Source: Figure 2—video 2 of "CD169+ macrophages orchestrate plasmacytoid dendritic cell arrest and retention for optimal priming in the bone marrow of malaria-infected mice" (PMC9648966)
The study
The authors infect mice with Plasmodium yoelii YM (Py YM), a lethal malaria parasite, and use two-photon intravital microscopy of the tibial bone marrow in living, anaesthetised mice to study how pDCs behave around macrophages.

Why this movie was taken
It compares infected marrow with and without a treatment designed to remove CD169+ MP. Both panels: 36 h after infection, PTCRA-EGFP mice carrying the diphtheria toxin receptor in the CD169 gene (siglec1 DTR/WT; the text leaves unclear whether these are bone marrow chimeras). Left (-DT): control PBS. Right (+DT): diphtheria toxin; both given 12 h before infection. Green: EGFP, pDCs. Red: CD169+ MP, labelled by anti-CD169-PE injected 16 h before imaging. Yellow is where green and red signals overlap. Contrast and saturation were enhanced. Stacks covered 50 µm depth in 5 µm slices. Each panel has its own clock (h:mm:ss), running to about 39 min. Scale bars 50 µm.

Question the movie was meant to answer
How do pDCs move in infected bone marrow with and without diphtheria toxin treatment, and does their movement differ?

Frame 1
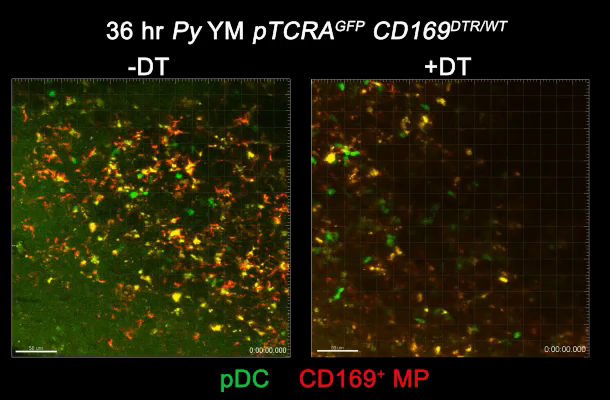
Infected bone marrow holds two partners here: plasmacytoid dendritic cells (pDCs), reported by EGFP, and CD169+ macrophages, labelled by anti-CD169-PE. In other work, marrow macrophages are largely resident cells that extend processes through the tissue and support blood-forming cells, while pDCs sense nucleic acids and release type I interferon. In this lethal infection, CD169+ macrophages prime pDCs to make interferon; pDCs hop between macrophages in uninfected marrow but mostly arrest beside them once infected (PMC5085251). The experiment asks whether that arrest needs the macrophages. Diphtheria toxin should kill cells that express its receptor from the CD169 gene.

At 36 h, the control macrophages form a dense, branched network, with compact pDCs in between. In the toxin-treated marrow, strong PE signal covers about a quarter of the control's area, consistent with depletion, though compact PE-positive objects remain, perhaps survivors or debris. EGFP-channel signal overlaps most of the strong PE signal in both marrows, so overlap alone does not show pDC contact; autofluorescence, bleed-through, stacked cells or engulfed material could all produce it. pDCs persist after toxin, some elongated. Much of that field is dim, so cell numbers cannot be compared directly, and one frame cannot show motility.

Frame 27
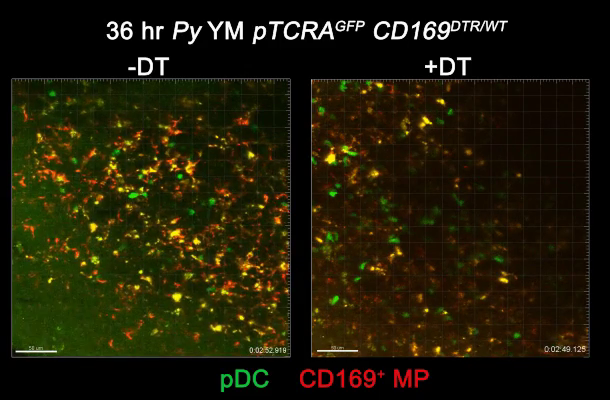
Within three minutes, pDC behaviour already looks different in the two marrows. In the control, most distinct pDCs hold their positions among the branched macrophages: the elongated pair near the centre and the compact cells around it barely move, although two smaller pDCs slip about 10 µm. In toxin-treated marrow, at least three pDCs crawl 17–23 µm along fairly straight paths, about 6–8 µm per minute, while the remaining PE-positive objects stay put, so tissue drift does not explain it. Another pDC, stretched in the lower part of the tissue, shortens into a compact body toward one end within about the first minute. This fits a crawling cell pulling in its rear, probably through actomyosin contraction, although movement through depth could also alter its outline.

The contrast suggests that macrophages help hold pDCs in place, through contact, local signals or the activation they give pDCs. It does not show which, and toxin-induced cell death could itself change pDC behaviour. Three minutes is too short to separate sustained migration from local wandering.

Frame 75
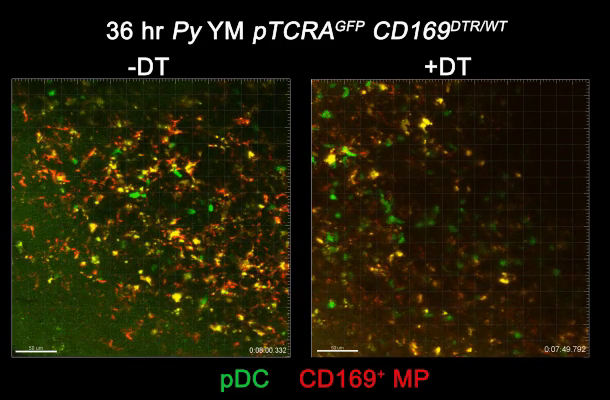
Toxin-treated marrow supports active pDC crawling, now sustained over minutes. Two pDCs beside a pair of persistent PE-positive objects draw close together; one, probably of these two, then stretches and travels about 40 µm past the objects in some five minutes, dimming as it goes. Another moves about 30 µm away from the bright upper PE-positive object in four minutes. Paces near 8 µm per minute fit amoeboid migration, probably driven by actin protrusion and rear contraction, and the dimming probably reflects movement out of the imaged depth rather than death. Elsewhere, pDCs become arranged in an elongated chain, while others, such as the bright cell low in the field, largely hold position, so behaviour is mixed.

Control pDCs are not all static: one near the centre elongates and shifts by nearly a cell length, one at the far edge of the macrophage network begins to creep inward, more than 10 µm in four minutes, and a few others brighten or come into view. The elongated central pair still stays put. Macrophages may therefore restrain pDCs locally rather than immobilise them all, but these few cells cannot prove that.

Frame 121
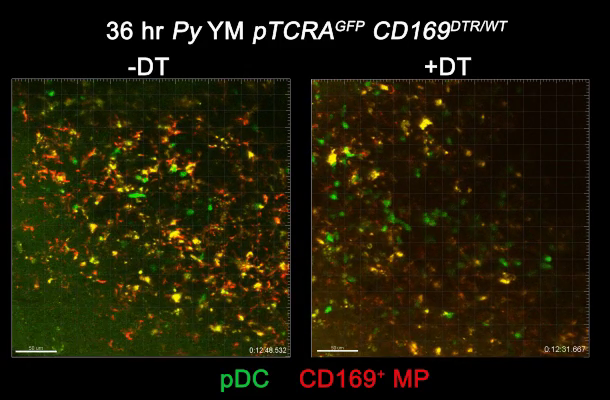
In toxin-treated marrow, a pDC now migrates persistently. One cell crosses open tissue toward persistent PE-positive objects, covering about 55 µm in under five minutes at a steady pace, and ends the interval lying against one of them. That is roughly 12 µm per minute, brisk for an immune cell in tissue and probably driven by amoeboid, actin-based crawling. The objects around it stay fixed, so this is the cell's own movement, though its path could be chance or guided by chemokines. A second pDC, farther out in the dim tissue, crawls nearly 30 µm.

Other pDCs remain in the loose chain, and a nearby group becomes more conspicuous. Lost macrophage contact may therefore free only some cells, while others stay near one another.

In the control, the bright elongated pDC stays anchored, while a neighbour changes from a stretched shape to compact bodies. The pDC creeping in from the network's edge reaches a bright PE-positive macrophage, overlaps it and emerges on its other side, about 16 µm on in five minutes. Contact with a macrophage therefore need not stop a pDC, but control crawling is about a quarter as fast as the treated run.

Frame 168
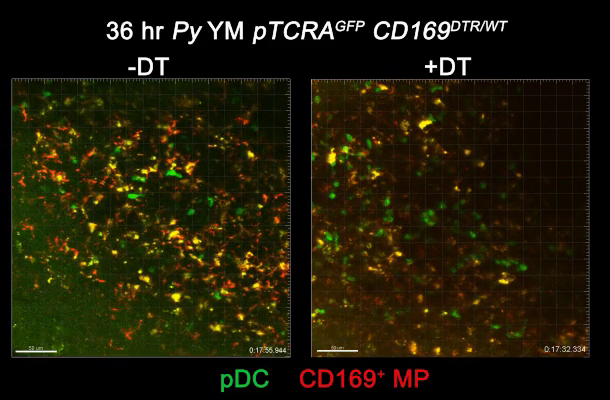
Toxin-treated pDCs pass fixed PE-positive objects without stopping for good. A pDC emerges from beside the object where the earlier fast cell had arrived, almost certainly the same cell, skirts a compact pDC and runs another 50 µm or so in about three and a half minutes to the tissue edge. Nearby, another pDC crawls nearly 40 µm in five minutes toward a different PE-positive object and lengthens beside it, with a second pDC following part of the way. Two adjacent pDCs separate, one travelling nearly 30 µm before slowing beside other pDCs. The elongated chain breaks into separate cells, so it was a transient arrangement, while the neighbouring group remains. Other pDCs barely move.

Control pDCs crawl too, despite a dense macrophage network. The one that passed a PE-positive macrophage moves steadily on, about 20 µm in five minutes, while a lower pDC shifts about 15 µm, mostly at the end. Restraint still looks local: the elongated central pDC stays put, and the compact pDCs beside a nearby macrophage give way to one stretched profile there, probably extending or overlapping without leaving. Depletion seems to shift the balance toward faster crawling rather than switch movement on.

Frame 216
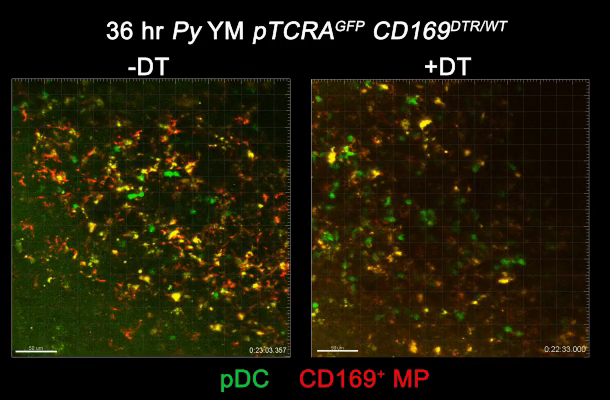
Toxin-treated marrow again supports directed pDC crawling. One pDC at the tissue's upper edge gathers from a stretched shape into a body with a trailing tail, then advances nearly 30 µm in five minutes along a nearly straight path, becoming irregular and lobed, probably as actin-driven protrusions probe the tissue. Its pace, about 6 µm per minute, is roughly half that of the earlier fastest cell. Beneath it, a second pDC seems to slide along the flank of the large, fixed PE-positive object, sits under it for a minute or two, then leaves on the far side. That looks like brief surveying of an object rather than arrest on it. Nearby pDCs beside another PE-positive object change shape without leaving, and the ring-like group holds together, so depletion does not mobilise every pDC; signals among pDCs or surviving objects might retain some.

In the control, the elongated pDCs near the centre remain in place, both developing two lobes without a neighbour leaving. The slow crawler from the network's edge advances another 12 µm or so, and a faint pDC low in the marrow appears to move about 20 µm. Most other distinct control pDCs shift only a few µm, which fits local restraint.

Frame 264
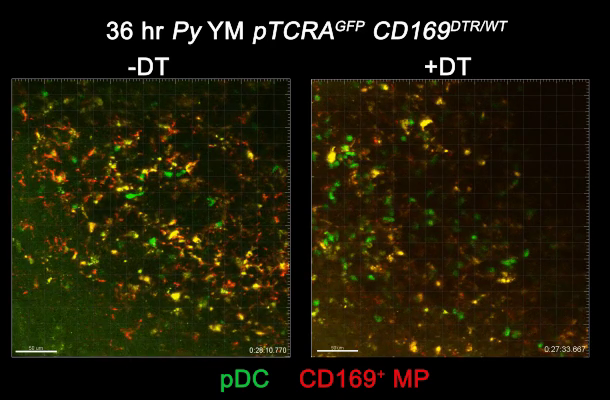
In toxin-treated marrow, the pDC clusters turn out to be temporary. The ring-like group opens within about two minutes and its cells become separately visible, and one pDC draws roughly 15 µm away from the elongated trio near a PE-positive object. Signals among pDCs are therefore an unlikely lasting hold; perhaps these cells simply crowd and pass one another. A lower pDC also crawls more than 20 µm.

The pDC that had crossed the upper edge turns and dims almost to nothing; a pDC then appears nearly 30 µm away, against one of two fixed PE-positive objects. This is probably the same cell, dipping out of the imaged depth. Its arrival could be attraction to surviving macrophages or debris, or chance wandering. The cluster around another bright object rearranges without dispersing.

In the control, the central elongated pDC stays in place, smoothing from two lobes into a single stretched profile, while the two-lobed profile beside the branched macrophage resolves into two separate pDCs that both remain. A lower pDC and the slow crawler from the network's edge each move about 15–20 µm among macrophages. Mobility therefore still overlaps between the two marrows, with more rearrangement after depletion.

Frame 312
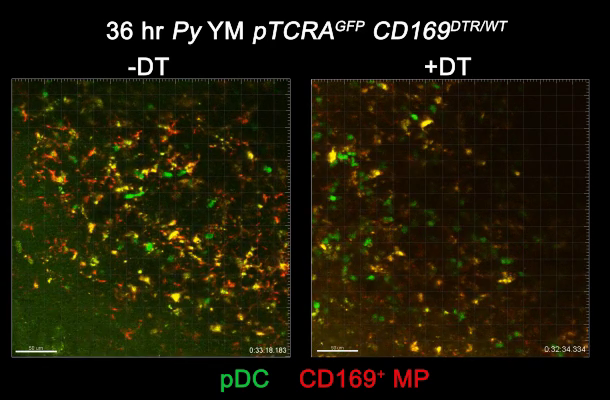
In toxin-treated marrow, pDCs now show both lingering and brief contact at PE-positive objects. The pDC that had come to lie between two fixed objects does not resume its long run: it stretches, shifts less than 10 µm, then becomes compact again. This looks like local probing, probably by actin protrusion, and fits a pause at a contact or local cue, though crowding could also slow it. A second pDC slides from the underside of the brighter object around its edge and away, about 30 µm in four minutes, so association with the same object can be brief. Three others, two low in the field, crawl some 20 µm. The cluster beside the other large object reshuffles without dispersing. At the end of the interval pDCs and PE-positive objects dim slightly together, which points to focus or signal rather than pDC behaviour.

In the control, the central elongated pDCs remain anchored among branched macrophages. The slow crawler moves another 15–20 µm toward a bright PE-positive macrophage, and a pDC near the tissue's far side brightens and shifts about 10 µm. The typical pDC moves only a few µm in either marrow over this interval, so depletion shows here mainly as extra longer runs.

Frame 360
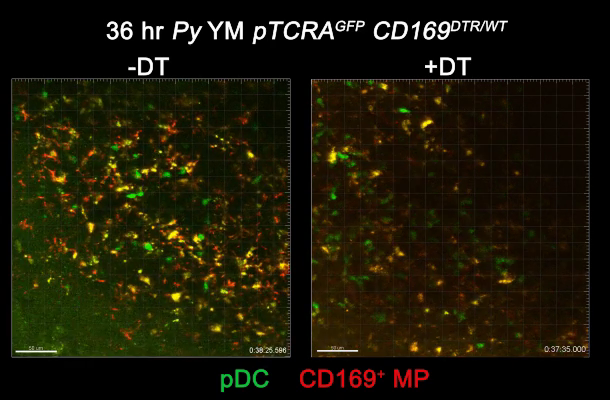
Over the last five minutes, pDCs in both marrows alternate between holding position and crawling. In toxin-treated marrow, the pDC that had paused between two fixed PE-positive objects lingers for most of the interval, then stretches and moves away, ending roughly 15 µm from where it began. Its stop was therefore temporary, whether contact, a local cue or crowding caused it. The pDC that had slid off the brighter object keeps going, about 30 µm in under four minutes, until it leaves the tissue's upper edge, and another at the lower edge crawls about 25 µm. The group beside the lower PE-positive object reshapes without dispersing. Many pDCs there dim together near the end, and PE-positive objects dim with them, which suggests a change in focus or signal rather than coordinated departure or death.

In the control, the central elongated pDC stays anchored but shortens, while others shift about 10–20 µm among macrophages. The slow crawler now comes to rest against a bright PE-positive macrophage.

Across the movie, the longest, fastest runs occurred after toxin treatment, consistent with macrophages restraining pDCs. Control pDCs can also travel far, but slowly, and toxin effects beyond macrophage loss remain possible.

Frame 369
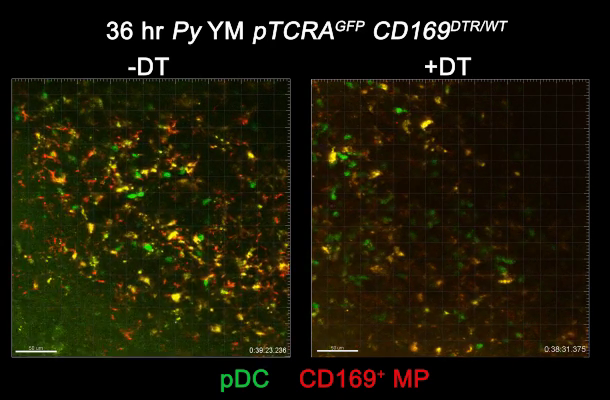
In the last minute, pDC behaviour in both marrows still mixes pausing, reshaping and short moves. In the control, the central elongated pDC remains anchored, but a stretched pDC at the far edge of the macrophage network shortens into a compact body displaced by nearly 10 µm. This fits rear retraction during a crawling step, though a move through depth could contribute. It suggests that brief, fast steps remain possible with macrophages present; what still sets the toxin-treated marrow apart is the faster, longer runs seen earlier.

After depletion, the upper pDC draws in its shape and ends several µm away, while pDCs beside the bright PE-positive object rearrange without dispersing. The pDCs that had dimmed together stay dim but remain near their earlier positions, and the PE-positive objects also stay dimmer, which favours lasting loss of focus or signal over death or departure. One minute cannot settle whether macrophage loss changes average motility.

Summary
In malaria-infected marrow, EGFP-reporting pDCs crawl, probably by actin-driven amoeboid movement, among CD169+ macrophages that stay fixed. In the control, macrophages form a dense branched network. One elongated pDC near the centre holds its position for all 39 min while changing shape, and most distinct neighbours shift only a few µm. Control movement is slow rather than absent: one pDC creeps in from the network's edge, passes a PE-positive macrophage and covers about 100 µm between about 4 and 35 min, near 3 µm per minute, before resting against another.

After toxin, branched macrophages are scarce from the start, consistent with depletion, but compact PE-positive objects persist. More pDCs make fast runs: one covers about 140 µm between about 5:00 and 16:17 at roughly 12 µm per minute, touching a PE-positive object on the way and moving on. Others slide around such objects and leave within minutes, or pause and then depart (27:33–37:35). Loose pDC groups form and break up, while many treated pDCs barely move.

This fits earlier work in which pDCs hop between macrophages in uninfected marrow, arrest beside them in infection, and need them to make interferon (PMC5085251). Without macrophages, pDCs may lack a tether, or may never be primed to stop; the movie cannot say which.

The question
Largely answered for these two fields: pDCs move in both, and move farther and faster after toxin. Among tracked pDCs, about 4–5% of three-minute steps exceed 10 µm in the control, against 11–14% after toxin; the typical step is small in both (about 1 and 2 µm). Tracked in the same way in the study's wild-type movie, such steps make up about 8–11% in uninfected marrow and at most 1% in infected marrow, so treated pDCs resemble unarrested ones. The difference is not absolute: control pDCs crawl, and the contrast narrows at 27:33–32:34. Only one field per condition is shown, brightness differs and changes, and cells leave the imaged depth, so firm averages need three-dimensional tracking across mice. Toxin effects beyond macrophage loss also remain possible.

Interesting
1. One control pDC stays anchored for 39 min while another crawls about 100 µm past macrophages. The first may be held by a lasting contact, or be in a different activation state. Both behaviours are clear; the cause is a guess. Adhesion blockade, or an interferon reporter combined with tracking, could test this.

2. Treated pDCs form a ring and a chain that dissolve within minutes. They may exchange signals briefly, or simply crowd together. The groups are fairly clear, but true contact is uncertain. Finer depth sampling, and comparison with randomised positions, would help.

3. Compact, immobile PE-positive objects remain after toxin, most with overlapping EGFP-channel signal, and pDCs touch several without staying. Because the antibody was given about 32 h after toxin, surviving macrophages or other phagocytes seem likelier than early debris. Infection itself also reduces these macrophages and leaves PE-positive debris by 36 h (PMC5085251), and autofluorescence is possible. I am confident the objects persist, but not that they attract pDCs. Unlabelled controls, viability and macrophage markers, and pDC dwell times near objects versus random sites could test this.

